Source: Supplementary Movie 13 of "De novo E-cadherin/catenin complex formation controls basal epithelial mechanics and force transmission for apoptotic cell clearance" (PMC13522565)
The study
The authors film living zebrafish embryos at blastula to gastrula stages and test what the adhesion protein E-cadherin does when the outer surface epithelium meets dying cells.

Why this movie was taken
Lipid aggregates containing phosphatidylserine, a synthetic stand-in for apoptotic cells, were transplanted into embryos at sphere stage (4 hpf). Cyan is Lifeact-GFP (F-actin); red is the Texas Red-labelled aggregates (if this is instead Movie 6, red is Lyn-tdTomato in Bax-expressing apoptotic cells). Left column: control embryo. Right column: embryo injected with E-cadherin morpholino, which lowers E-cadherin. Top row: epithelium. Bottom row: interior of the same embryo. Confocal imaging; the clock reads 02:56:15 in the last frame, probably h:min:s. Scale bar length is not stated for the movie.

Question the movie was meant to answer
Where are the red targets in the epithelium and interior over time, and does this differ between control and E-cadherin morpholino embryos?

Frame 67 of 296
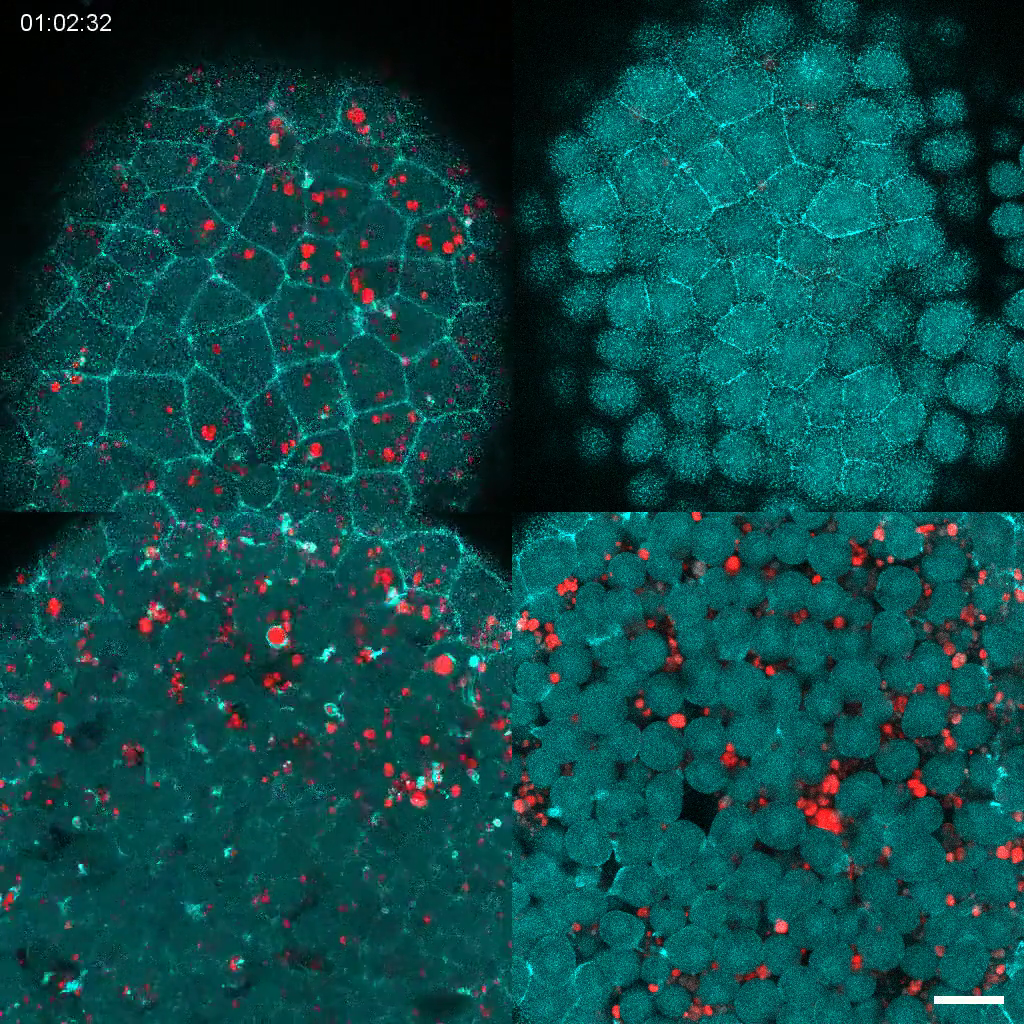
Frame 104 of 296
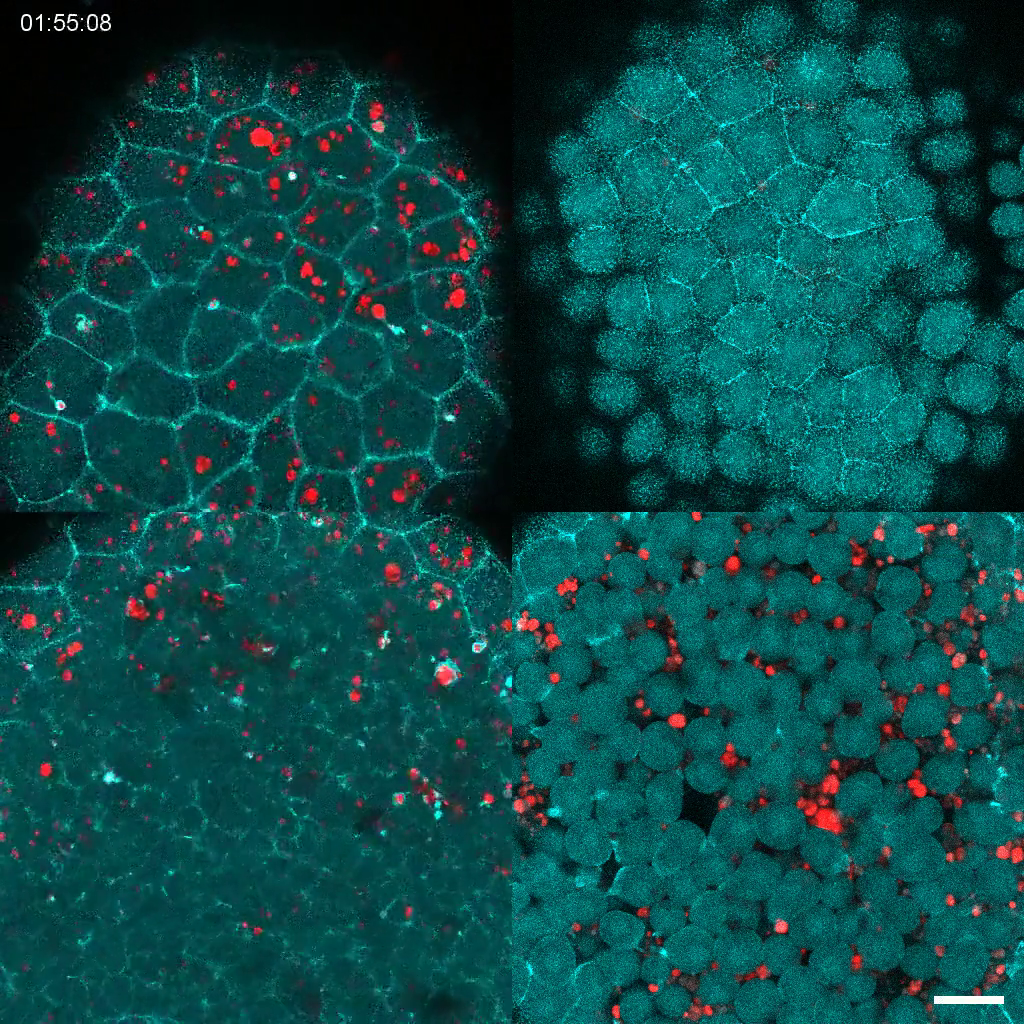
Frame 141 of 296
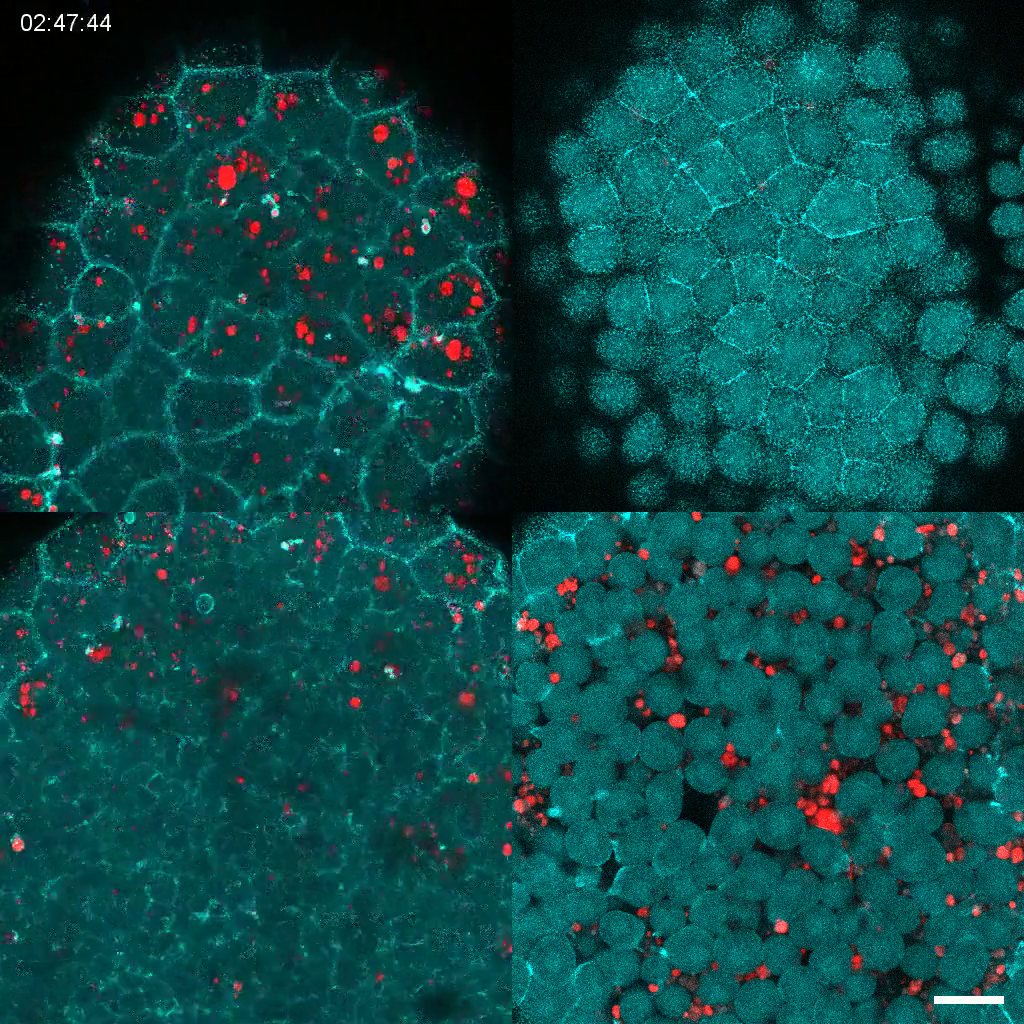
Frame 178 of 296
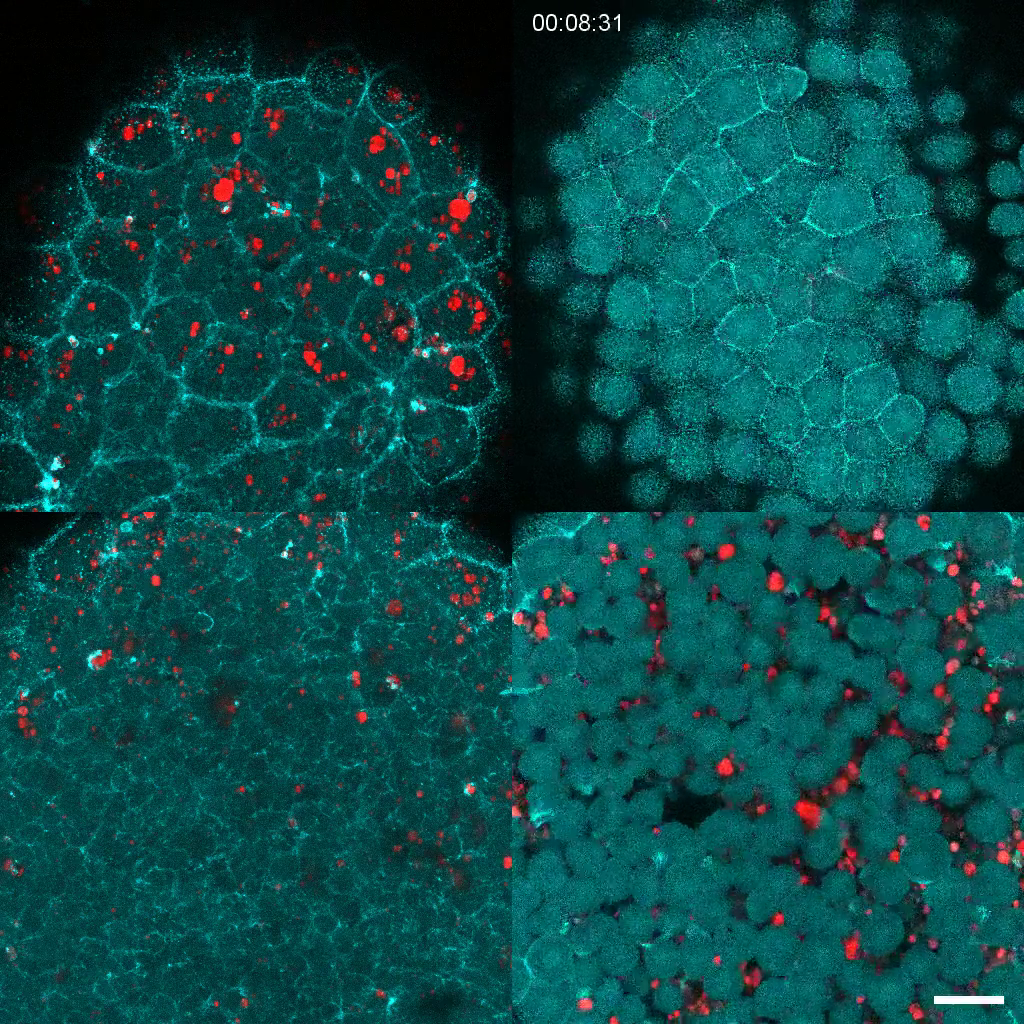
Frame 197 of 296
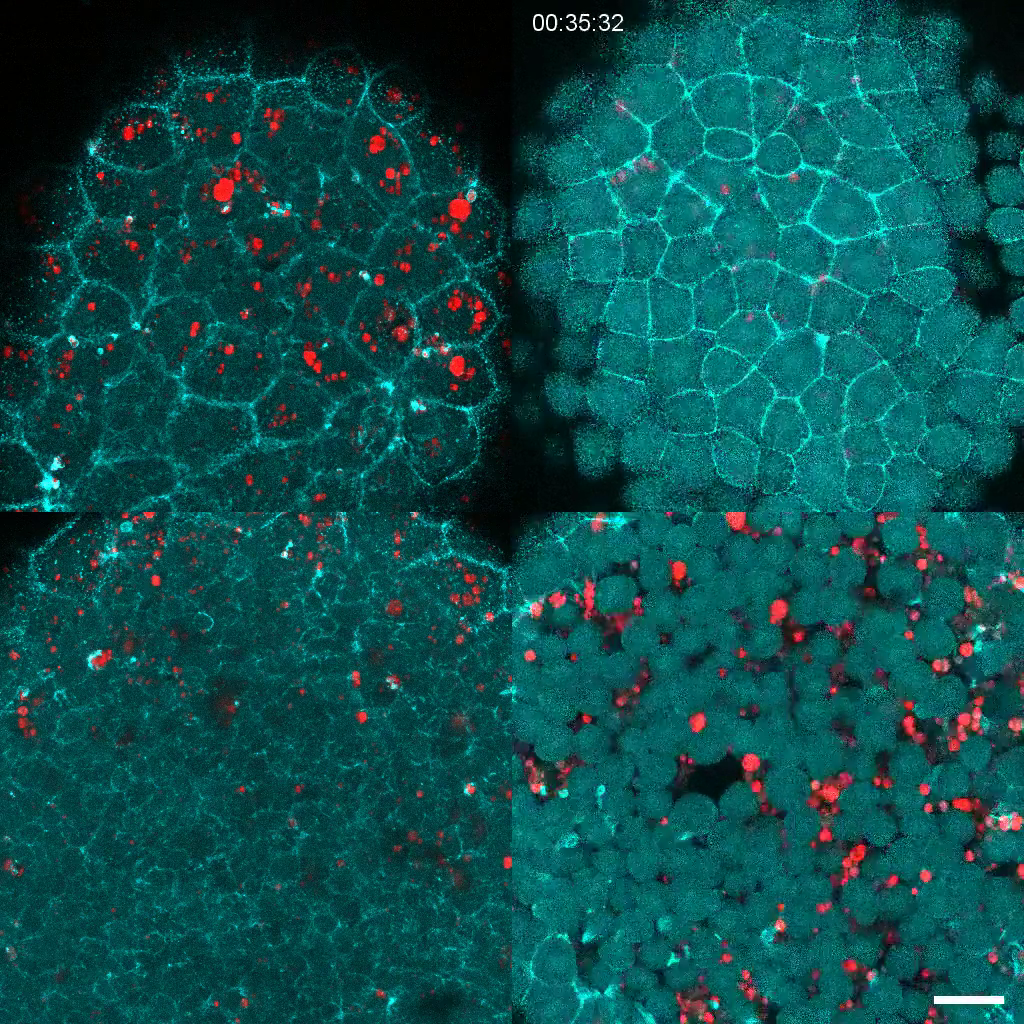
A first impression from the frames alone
A loaded EVL cell closes within minutes inside an F-actin ring. Seen: F-actin outlines the cell at about 02:18 and closes to a bright point by about 02:24, leaving neighbour borders radiating from it and targets beside it. F-actin persists there afterwards. Established: ring closure with a neighbour rosette is typical of epithelial cell loss. Inference: engulfing targets may itself lead to loss of the engulfing cell. Strong apical constriction and chance extrusion are alternatives, and other loaded cells remain.

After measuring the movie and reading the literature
One target-filled surface cell vanishes in an actin ring
In one living zebrafish embryo, one small surface cell that already held fat particles was suddenly outlined by a bright actin ring, pinched shut within about six minutes and had not reopened half an hour later, which looks like the known way embryonic skin expels a failing cell; why it happened is untested.

The outer epithelium of the zebrafish blastula is both barrier and scavenger, and the paper argues that it swallows targets without disturbing its cohesion. In the control embryo of Movie 13, one scavenger nonetheless closes out of the sheet. This is one cell in one embryo. Whether its body left, which way, and why cannot be tested here: nothing was filmed above the sheet, and there is no section, death marker or target-free control.

What is seen is clear. The cell is small, with usable outlines of about 600-860 µm2, and carries aggregates an hour beforehand. A bright actin streak by its targets thickens from frame 112. Between two frames 85 s apart, F-actin nearly doubles along the lower-right outline and rises along the top, while the rest of the sheet keeps its brightness and sharpness. The inner area falls from 495 to 271 µm2 over three intervals and is gone in the next. Neighbour borders meet at the point and still do about 34 min later.

The panel below adds depth. As the ring closes, actin appears in the interior plane at the same position and shrinks from 200 to 11 µm2 over four frames. Weaker deep actin had occupied this tile an hour earlier, so the timing, not its mere presence, is the evidence. Red signal below also rises briefly (17 to 91 pixels). Pictures suggest an aggregate already there drifting in, but downward transfer is not excluded, and I leave direction nearly open.

Purse-string extrusion is the best reading. Damaged cells of this same epithelium gather actin and myosin within about 120 s and are pushed out as the ring tightens; vSrc cells leave by a constricting junctional ring. A pinched apex over a retained body is the main rival. Division makes a similar star in Movie 17, but here the whole outline closes and no daughters are seen.

That engulfment caused the loss is unsupported. Other loaded cells stay, though I did not count them. None of four other movies, sampled by eye and all with Bax+ targets, shows a clear second case. Transplant injury, light damage and chance death remain open. I found no extrusion or cell loss in the text and legends read; the image of Supplementary Fig. 4F remains unopened. Apical constancy was measured within ten minutes of uptake, so this event does not contradict it.

Deciding tests: full stacks above and below with nuclear, membrane and caspase reporters; loss per cell-hour against load; sham-transplanted embryos.

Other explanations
1. Constricted apex with the body kept below (about 12%). For: no marker of the body. Against: no re-expansion in 24 frames; deep actin gone in about 3 frames.
2. Basal phagocytic cup or epithelial arm mistaken for a ring (about 7%). For: actin streak by the targets for about an hour, earlier deep actin in the same tile, such protrusions described in the paper. Against: the outline meets neighbour borders at vertices, which merge at closure.
3. Cytokinesis (about 4%). For: division makes a similar star in Movie 17. Against: the whole outline closes, no daughter pair seen.
4. Focus shift, splice or display change (about 2%). Against: flat statistics elsewhere and frame differences near 10-12 throughout.
Trigger if lost: chance death, transplant injury, phototoxicity, crowding or load; one event cannot separate them.

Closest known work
PMC5665469 (opened), nearest: laser-damaged EVL cells in Lifeact-GFP zebrafish gastrulae are pushed out by a tightening actomyosin ring. Same tissue, marker, ring and minutes-scale timing; differs in a laser trigger and no phagocytic targets. Left as new: only that this 1 cell was carrying targets and no deliberate injury was aimed at it.
PMC6224566 (opened in passages): vSrc EVL cells leave by a constricting junctional ring that splits them apically and basally. Same tissue and ring; oncogene trigger. The split could also explain the deep actin spot.
PMC5158079 (abstract only): epithelial cells engulf extruded apoptotic cells bearing bacteria; related only to cargo passing to neighbours.
PMC13522565 (source, opened): uptake by EVL; no loss found in what I read.
Six searches returned no paper on loss of a cargo-loaded EVL cell; this is a limited search.

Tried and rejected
Watershed areas over the whole sheet were over-segmented (79-117 regions), so no population comparison was made. Cytoplasmic Lifeact in the loaded cell was lower than three hand-placed neighbours at frames 66-106 (47-63 versus 60-87) and about equal by 117-122; red exclusion and compression make this weak, so early sickness is not claimed. A lower-left bright spot (frames 118-150) is persistent actin between cells, not a closure. A ring-like cell in Movie 19 control (frames 82-88) keeps its target and stays open to frame 106. A small bright-bordered cell in the E-cadherin morphant (frames 276-296) does not close by the end. Total red area in the epithelial box was uninformative because neighbours drift in.

